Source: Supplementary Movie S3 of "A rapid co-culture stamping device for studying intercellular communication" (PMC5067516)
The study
The authors built a peel-off PDMS microfluidic stamp that seeds two adherent cell types in alternating parallel strips on a culture dish. They use it to film mouse aortic endothelial cells (EC, from a p53-deficient mouse) beside mouse cardiac-derived mesenchymal stem cells (SC).

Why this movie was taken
It supplies single-cell tracks of EC in EC-SC co-culture. Single panel, greyscale transmitted light; no fluorescence is shown. Channels run horizontally, so 'normal to the channels' is vertical. The straight lines in the first frame are probably edges of the stamp, which was removed after about 4 h of attachment. EC and SC strips alternate; which is which is not stated for this file. Coloured lines are manual ImageJ tracks of 30 EC, 10 from each of 3 strips; colours only tell tracks apart. The paper gives the frame interval as 20 min in one place and 30 min in another. The last frame is labelled 84 hrs. Scale bar 200 µm.

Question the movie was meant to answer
How do individual endothelial cells move, how far and in which directions relative to their seeding strip, when stem cells occupy the neighbouring strips?

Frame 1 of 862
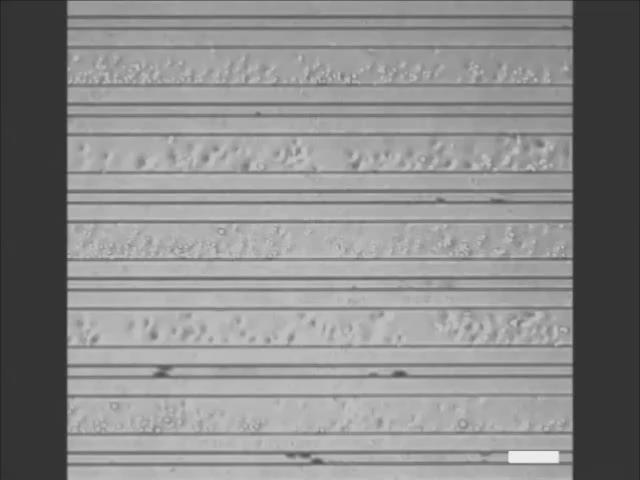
Two adherent cell types share one dish here: mouse aortic endothelial cells and cardiac mesenchymal stem cells, confined to alternating strips about 150 µm wide with roughly 200 µm of empty substrate between them. Cultured endothelial cells normally grip the substrate through integrins, extend lamellipodia and crawl, while cell-cell junctions and contact inhibition restrain them where they are crowded. At a free edge they tend to move outward. Mesenchymal cells release growth factors and chemoattractants in other settings, so the experiment asks whether stem-cell neighbours bias that movement across the gap. Loss of p53 weakens a brake on division, so proliferation may also add crowding pressure.

At present the populations are separate and poorly spread. Three strips hold small, compact, often bright-rimmed cells, densest along one side of the channel, probably from uneven loading. The two strips between them hold larger, darker, more widely spaced cells. Because the tracked endothelial cells come from three strips, the small cells are probably endothelial and the larger ones stem cells. The sharp channel borders suggest the stamp is still in place, so walls, rather than cell behaviour, keep the gaps clear. No tracks have been drawn and migration cannot yet be judged.

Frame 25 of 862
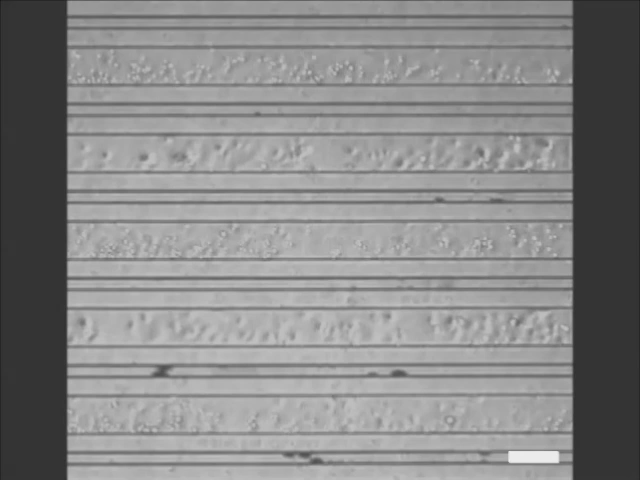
The small cells, probably endothelial, are rearranging inside their channels rather than leaving them. The even band they formed along one wall has broken into loose groups separated by barer patches. In the middle strip, one group gradually moves off the wall toward mid-channel and ends as a compact cluster. The stepwise shift suggests early crawling plus cell-cell adhesion, probably through cadherins, drawing neighbours together while their grip on the substrate is still weak. Slow fluid drift of poorly attached cells in the channel could contribute. Many stay compact and bright-rimmed, so they have not clearly flattened, though a small focus change could exaggerate the brightness.

The larger cells, presumably stem cells, also shift position, and several look flatter and less sharply outlined, consistent with gradual spreading. Neither population crosses the channel borders, and the stamp edges remain. This movement therefore says nothing yet about attraction between strips: the walls still limit it.

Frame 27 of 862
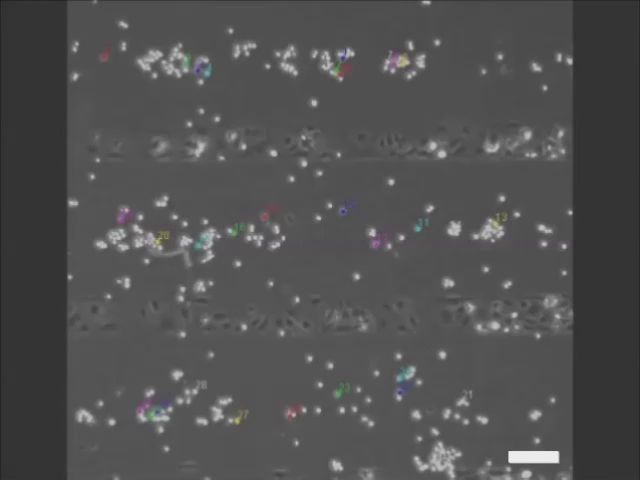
The stamp has been peeled off, so both populations now face open substrate, and they differ clearly in attachment. The small cells remain round, bright and clumped, meaning they have barely spread. The numbered track starts lie among them in all three strips, which supports their identity as endothelial cells. The stem cells between them are flatter, darker and still sharply bounded by their former channels, so they have probably built firmer integrin adhesions.

Single round cells now dot the gaps and even the stem-cell strips. Their abrupt appearance across the cut, with no protrusions or intermediate positions, suggests that peeling and medium flow dislodged weakly held cells, probably mostly endothelial, rather than that they crawled there. It also makes passive drift a likelier cause than crawling for the earlier clustering in the channels. The tracks have only begun, so directional migration cannot be judged, and these strays will blur the seeding edge as a starting line.

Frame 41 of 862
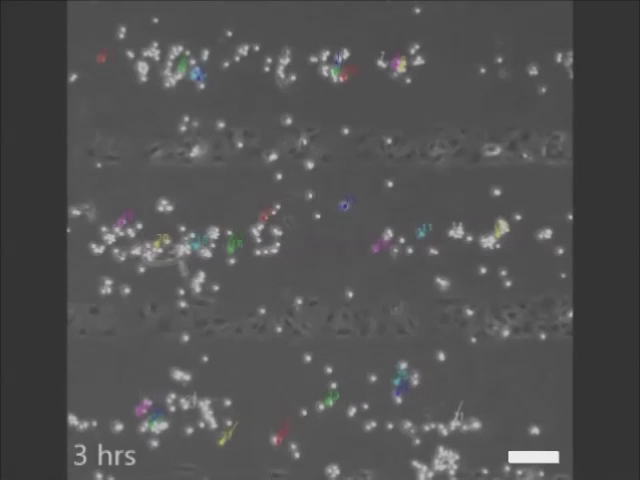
The stem cells are settling into their strips, while most endothelial cells are still only loosely attached. Many bright, round cells that sat on the stem-cell strips, especially at their denser ends, are no longer visible, leaving mostly flat, dark cells. Some may have spread by building integrin adhesions and actin-supported lamellae, but loose strays may simply have drifted off. The stem cells have not visibly advanced beyond their former channel edges.

By the 3 h label, the endothelial cells remain mostly round and clumped, with a few possibly starting to flatten. Clusters shuffle and regroup nearby. In the third strip, several separated cells moved in roughly the same direction, up to about 100 µm, mostly early in the interval, then nearly stopped. That shared, brief movement by unspread cells suggests residual flow after peeling, followed by firmer attachment, more than chemotaxis. Tracks in the other two strips stay short, so these first steps are weak evidence for attraction by stem cells.

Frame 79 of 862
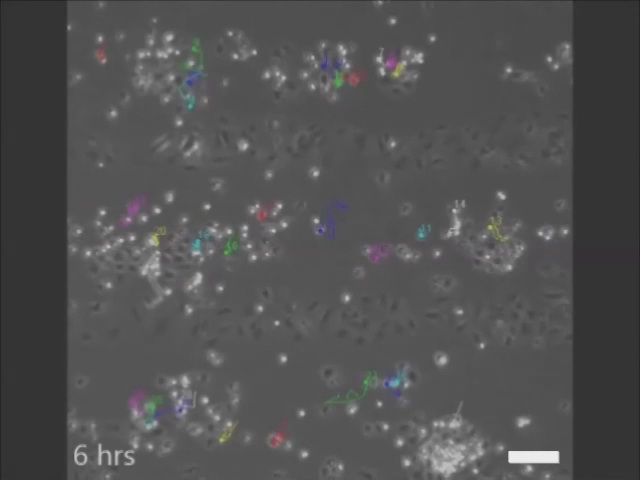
The endothelial cells are now gaining a firmer hold and starting to crawl. In the middle strip, bright, round clumps flatten into cobblestone patches of dark, touching cells, consistent with integrin adhesion, actin-driven spreading and retained cell-cell contacts. Patches appear late in the interval, and many cells elsewhere are still round. Just beyond the far edge of the third strip, displaced groups merge into a broad, crowded colony, still bright at its core.

Movement is uneven and shows no common direction. One first-strip cell travels about 130 µm toward the first stem-cell strip, then stalls by the 6 h label, while a close neighbour goes the opposite way. A third-strip cell covers roughly 150 µm, mainly along its strip toward other endothelial cells, and a gap-side cell in the middle strip later turns inward. Such divergent paths fit individual crawling and cell-cell adhesion better than shared flow or attraction to one stem-cell strip.

The stem cells have also begun leaving their strips, whose sharp borders have loosened by a few tens of micrometres, so the gap is closing from their side too.

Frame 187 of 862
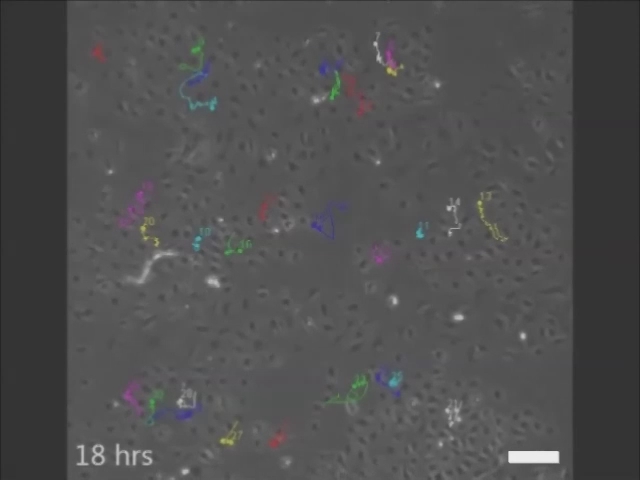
The endothelial cells complete their shift from loose clumps to a flat, adherent sheet, and the gaps begin to close. Bright, round cells thin out rapidly between 6 and 12 h as dark, spread cells replace them; the crowded colony beside the third strip relaxes more slowly, opening from its edges until its core is cobblestone too. Integrin adhesion and actin-driven spreading probably now outweigh cell-cell clumping, although some unattached cells may have been lost.

The stem-cell strips also broaden, and by 18 h much of the gap holds scattered cells, leaving barer areas where few cells were seeded. A minority of tracked cells crawl far enough to contribute. One first-strip cell moves roughly 130 µm toward the first stem-cell strip, another about 100 µm the opposite way, and a third turns along its strip. Two middle-strip cells advance about 80-100 µm toward the first stem-cell strip. Most others add only tens of micrometres, so stem-cell advance, flattened strays and perhaps division probably fill much of the space. Cells leave their strips from either side, as expected for spreading into free substrate, and once flattened the two types look too alike to identify untracked cells in the gap.

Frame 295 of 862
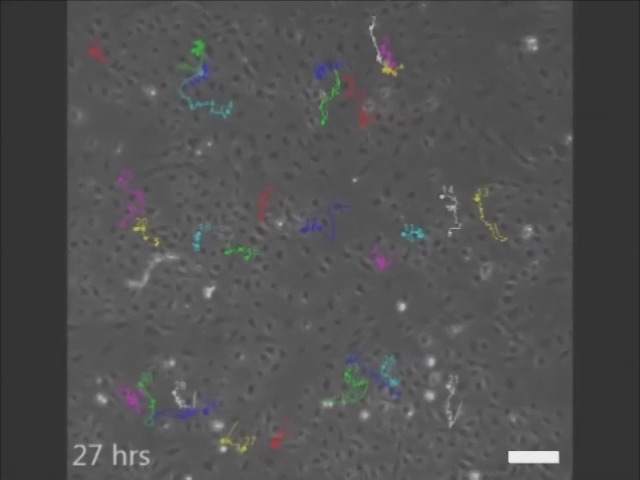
The flattened cells are now mixing into one increasingly continuous layer, with the endothelial cells mostly reshuffling inside it. In the third strip, several tracked cells crawl about 65-130 µm in small steps, straight or obliquely toward the second stem-cell strip, as the crowded colony beside them loses its tight cobblestone look. In the first strip, two cells move toward the first stem-cell strip by about 50-100 µm, while another heads about 70 µm the opposite way. Others, including one third-strip cell, run mainly along their strip, and most middle-strip cells barely advance. Release of crowding into free space explains this at least as well as attraction.

The gaps keep filling, though barer patches remain. Bright, round cells become more numerous from about 24-26 h, and roughly a third are gone an hour later. Some are probably rounding for division, which p53 loss could favour, but no clear daughter pairs can be followed. Others may be dying; one persists near the second stem-cell strip throughout and is probably detached.

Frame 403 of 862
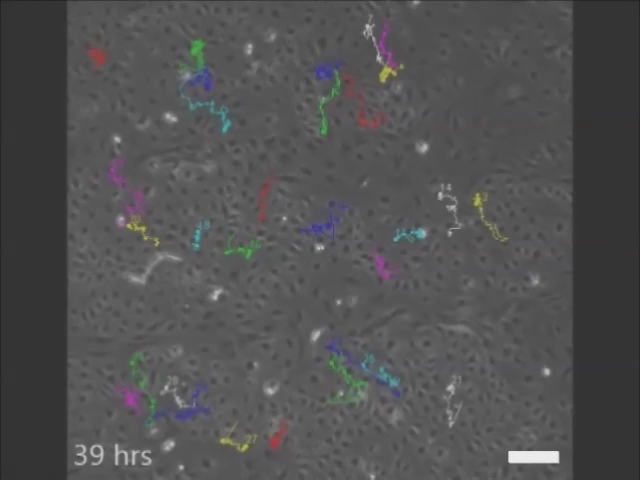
The layer is now close to confluent, and movement within it is mostly slow local rearrangement, with one regional exception in the third strip. There, three neighbouring tracked endothelial cells shift about 65-105 µm along similar diagonal paths, obliquely toward the second stem-cell strip, and two cells farther along the strip also advance that way. Such agreement between neighbours suggests junction-coupled movement, perhaps driven by relaxing crowding, though a stem-cell cue would look similar. Elsewhere directions still diverge: one first-strip cell goes about 70 µm toward the first stem-cell strip, another about 70 µm the opposite way, and most middle-strip cells add 50 µm or less.

Texture is also sorting. From about 33 h, bands of long, aligned cells sharpen between cobblestone patches, near the first stem-cell strip and beside the third endothelial strip. In a companion recording from the same study, fluorescently labelled stem cells form such elongated lanes between unlabelled cobblestone patches, so these are most likely stem cells squeezed or herded by growing endothelial sheets.

Brief bright doublets, gone by the next sample about two hours later, strengthen the case for division adding to that crowding.

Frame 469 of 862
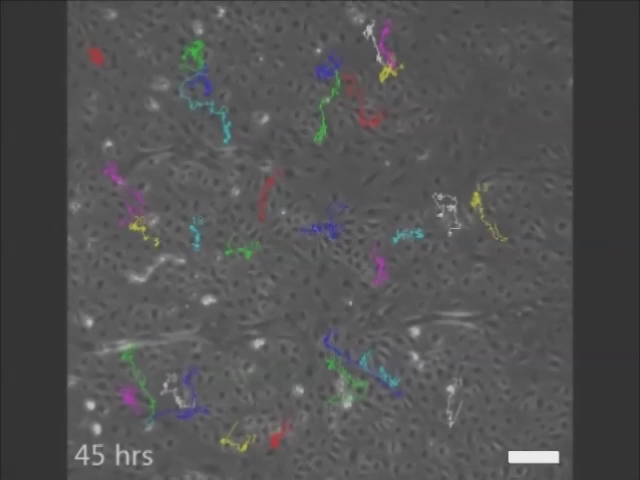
The endothelial sheets and the cells between them are sorting into sharper territories, and the boundary is becoming a ridge. From about 42 h, long cells line up end to end along the third-strip side of the second stem-cell strip. By 45 h they form a bright cable several hundred micrometres long, with shorter bundles farther along that lie inside the stem-cell strip's original footprint. The brightness suggests narrower, thicker cells, probably stem cells squeezed between cobblestone sheets, although active stem-cell alignment and contraction could look the same.

Third-strip tracks fit pressure from that side: three endothelial cells advance about 40-50 µm toward this border, one ending at the cable. Most other tracked cells add only a few tens of micrometres or circle locally, as expected in a crowded layer, so a stem-cell attractant is still not required.

Scattered bright, round cells still appear and vanish, consistent with continuing division. One bright pair in the second stem-cell strip persists throughout, too long for ordinary mitosis, and is probably dead or detached.

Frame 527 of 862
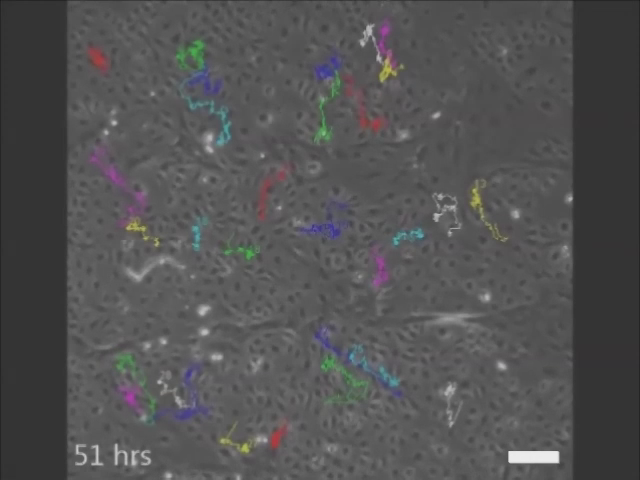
The ridge between the third endothelial strip and second stem-cell strip proves mechanically unstable: its long cable disintegrates, while a bundle farther along the border tightens. The cable holds until about 48 h, then fades, breaks into bright clumps near its inner end and leaves only a few compact, bright bodies along a faint seam by 51 h. Its cells have probably lost adhesion and rounded up or died, though some may have flattened back. The surviving bundle narrows into a compact, tapered spindle, consistent with actomyosin contraction along aligned cells. Tension exceeding substrate grip could explain both fates, although squeezing by neighbours remains possible. No lasting hole opens, so nearby cells seem to cover the space.

Most tracked endothelial cells move little. One middle-strip cell advances roughly 80 µm toward the first stem-cell strip, and two third-strip cells continue about 30-40 µm toward the second. The third-strip cell that reached the cable does not cross; it slips back slightly as the cable fails. These moves still do not show a shared attractant.

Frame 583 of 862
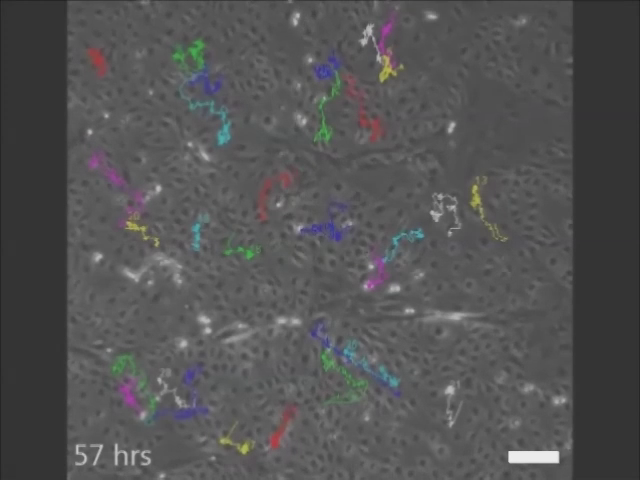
The border between the third endothelial strip and second stem-cell strip is building up again where its cable failed. The faint seam sharpens from about 54 h, and by 57 h short bright bundles and rounded cells line it, while the spindle farther along persists. Rebuilding at nearly the same place suggests a lasting mechanical boundary, where crowding or actomyosin tension repeatedly lifts aligned cells. A second seam becomes clearer within the first stem-cell strip, where a bright rounded pair also gives way to a compact body that lengthens to about 50 µm along aligned cells, perhaps the start of another contracting bundle.

Bright, round cells and doublets become more numerous across the layer, from about 40 to 50 in view. Roughly a third vanish within about an hour, so continuing division is likely, with death possible in fragment-like clusters, including some beside the middle endothelial strip. There they sit next to a thin bright fibre that has been present since the stamp came off, before the endothelial cells flattened; it is probably debris rather than a cell bundle.

Most tracked endothelial cells only jostle locally. One middle-strip cell moves about 80 µm toward the second stem-cell strip, mostly in one early jump with a bright, rounded cell at its end; division may have contributed to that step, which makes it weak evidence for attraction.

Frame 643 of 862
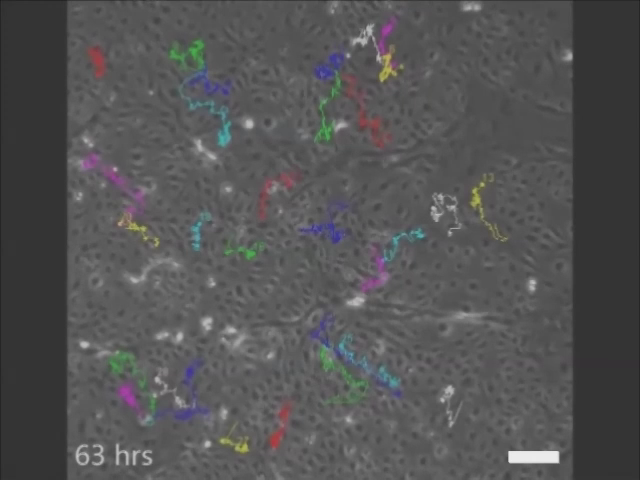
The border between the third endothelial strip and second stem-cell strip is turning over again rather than steadily tightening. Its rebuilt short bundles hold until about 60 h, then break into separate bright bodies by 63 h, probably cells losing adhesion or dying. The spindle farther along instead dims and thins without breaking, so some of its cells may be relaxing and flattening. A thin seam of long cells survives between them, so the boundary outlasts its individual bundles. In the first stem-cell strip the opposite happens: the short bright bundle roughly doubles in length, to about 110 µm, and swings slightly, consistent with more cells joining an aligned, contractile group.

Tracked endothelial cells are nearly stalled, adding at most about 50 µm and often retracing their paths, as expected when neighbours and junctions confine them. One first-strip cell edges toward the stem cells, but there is no shared drift. Bright doublets still appear and vanish, so division probably continues despite confluence, with death possibly offsetting some of it.

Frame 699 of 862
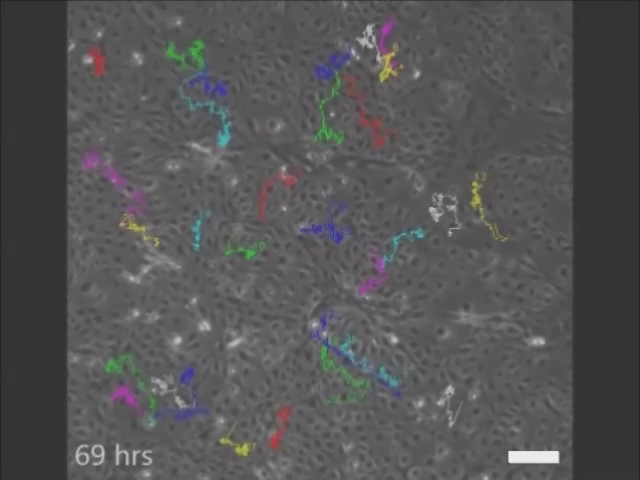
The dense layer keeps remodelling its multicellular bundles while endothelial migration stays nearly stalled. At the border of the third endothelial strip and second stem-cell strip, the spindle fades into diffuse, separate strands by 69 h, consistent with cells relaxing and flattening, though some could have detached. Nearby, a bright clump turns granular around 66 h and disappears, suggesting death or detachment. The adjoining seam bends from an oblique line into an arch around the tracked third-strip cells, its crest shifting roughly 40 µm toward the middle endothelial strip. It now lies well inside the stem-cell strip's original footprint, so the third-strip sheet seems to be pushing into stem-cell ground; loss of tension along the seam could also let it bow.

The bundle in the first stem-cell strip thins and splays, and a dark seam sharpens near it, so alignment there is redistributed rather than lost.

Most tracks add only tens of micrometres, with no shared direction. Some brief bright cells may be dividing, but two near the failed border persist throughout and are more likely dead or detached.

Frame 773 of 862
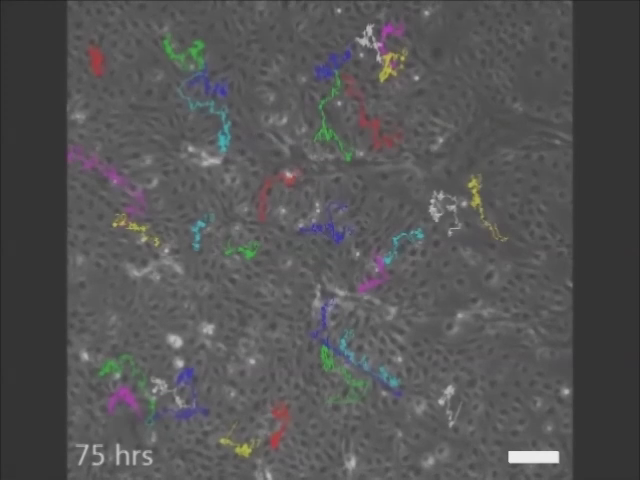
The border between the third endothelial strip and second stem-cell strip is lifting again, this time along the arch. The arch stays dark until about 72 h, then its crest brightens into a thin, angular ridge with a few rounded bodies at one end by 75 h. A tracked endothelial cell beneath it advances roughly 50 µm toward the crest without passing it, although both now lie within or beyond the stem-cell strip's original footprint. Cell and crest moving together strengthen pressure from the endothelial sheet as an explanation for the bend, although contraction of the aligned border cells could also raise the ridge.

The splayed bundle in the first stem-cell strip gathers into a shorter, thicker clump, consistent with renewed contraction.

Two other endothelial cells escape the general stall. One first-strip cell moves about 80 µm toward the stem cells, mostly by about 72 h, then stops at a dark, aligned seam. That seam lies near the far edge of the first stem-cell strip's original footprint, so the cell has already crossed most of that ground. A middle-strip cell moves mainly along its strip to the field edge, mostly late. Aligned seams may thus limit endothelial cells locally, but they move with the layer and have not kept these cells out of the original stem-cell strips.

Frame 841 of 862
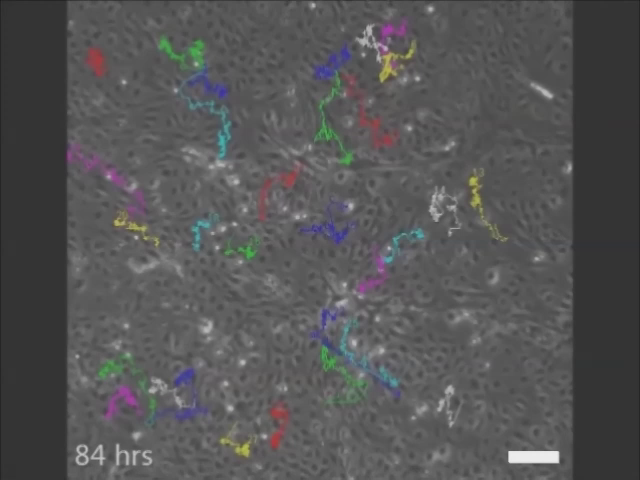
The border between the third endothelial strip and second stem-cell strip tightens, then gives way again, while the surrounding layer stays confluent. From 75 to about 78 h the arch's bright crest gathers at one corner into thick, splayed bundles, and cells beneath it elongate and fan toward it. That radial pattern favours actomyosin contraction, though pressure may add to it. The corner shrinks around 81 h, and by 84 h only scattered bright bodies and a faint seam remain, suggesting release of tension with detachment or death. The tracked endothelial cell beneath it still does not pass the ridge; it slips back as the ridge fails, while a neighbour edges about 60 µm closer.

In the middle strip, a row of small bright bodies appears near two tracked cells around 78 h and persists, too long for mitosis; these are probably dying cells or fragments. They are part of a wider change: bright bodies in view rise from about 50 to 60, and well over four fifths are still bright an hour later, a larger share than in most earlier samples. Death or detachment is therefore probably gaining on mitosis as a source of rounded cells.

Other tracks barely lengthen and share no direction. Without an endothelial-only comparison here, stem-cell attraction remains unproven.

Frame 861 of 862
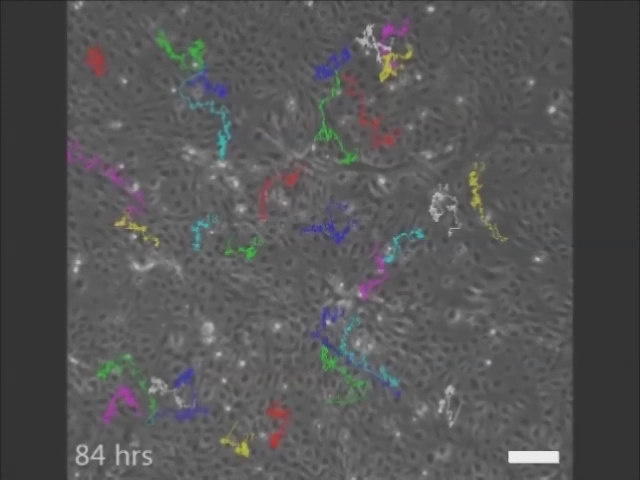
The co-culture ends as a confluent layer whose endothelial cells barely migrate, while the contractile borders keep remodelling. Along the middle-strip side of the first stem-cell strip, the aligned seam darkens, sharpens and bows into a smooth curve, probably through tension along its elongated cells. The first-strip endothelial cell that stopped there still does not cross the seam, although it has traversed nearly the whole original stem-cell strip. The failed arch near the third strip does not rebuild.

Two cells on the middle-strip side of the seam brighten, appear as doublets and then fade or disappear, consistent with division continuing under confluence. The row of bright bodies in the middle strip thins, as expected if dying cells or fragments are detaching.

Tracked cells add almost nothing. Over the whole movie, net displacement ranges from tens of micrometres to roughly 400 µm. The longest paths, about 290-410 µm, run obliquely or nearly straight toward a neighbouring stem-cell strip, with at least as much movement across the channels as along them, and several end inside a stem-cell strip's original footprint. Early spreading, free space, crowding and later confinement can account for this; attraction would need an endothelial-only control.

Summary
Endothelial cells move here according to grip, free space and neighbours. Before the stamp came off, channel walls confined both cell types. After peeling, the presumed stem cells were already flat and attached, while most endothelial cells were round and loose, so their first displacements mixed drift with crawling. From about 6 h, endothelial clumps flattened into cobblestone patches, probably as integrin adhesion and actin-driven spreading strengthened. By 18 h much of the gap held cells from widening stem-cell strips, flattened strays, some crawling endothelial cells and perhaps division. Up to about 39 h, some endothelial cells advanced as crowded colonies relaxed and the layer neared confluence. After that, most only jostled among their neighbours.

From about 33 h, elongated cells lined up between cobblestone sheets; labelled stem cells form similar lanes in a companion movie. By 45 h they formed bright ridges, which broke, regrew and bent until 84 h, probably under contractile tension and crowding pressure. Brief bright doublets suggest continuing division; after about 75 h bright bodies became more numerous and longer-lived, suggesting more death or detachment.

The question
Partly. Endothelial cells moved individually and unevenly, with net displacements from tens of micrometres to roughly 400 µm. Early paths diverge (frame 79). The six longest net displacements, about 290-410 µm, run toward a neighbouring stem-cell strip with at least as much movement across the channels as along them, and these cells end inside a stem-cell strip's original footprint. Frames 643 and 861 show most cells adding little late on. Some first-strip cells go the opposite way, but the companion wide-field movie of the same dish shows further stem-cell strips beyond both edges of this field, so leaving a strip on either side leads toward stem cells. Free space lay in the same directions, so this movie cannot separate outward spreading from stem-cell attraction. That needs an endothelial-only control.

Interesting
First, the border of the third endothelial strip and second stem-cell strip repeatedly builds and loses bright ridges: a cable at 45 h that fails by 51 h, bundles at 57 h that break by 63 h, and an arch near 75-78 h that is gone by 84 h. This could be a cycle of contraction and adhesion failure. I am confident of the recurrence, less of the cause. Traction force microscopy with blebbistatin would test it.

Second, these borders move. By 75 h the arch lies on the far side of the stem-cell strip's original footprint with tracked endothelial cells beneath it, and a first-strip cell crosses most of the other stem-cell strip before stopping at a seam. So endothelial sheets probably displace or compress stem cells, while the aligned seam limits mixing. In another culture model, contact repulsion can sort epithelial from mesenchymal cells (PMC6589087). Confidence in a true barrier is low: few cells, and confluence alone could stop them. Labelling both types and cutting the seam with a laser would help.

Third, bright doublets persist in the confluent layer, suggesting weakened contact inhibition, perhaps through p53 loss. Division is moderately likely; the p53 link is a guess. A nuclear reporter, EdU and caspase staining, compared with wild-type endothelium, would test both and identify dying cells.

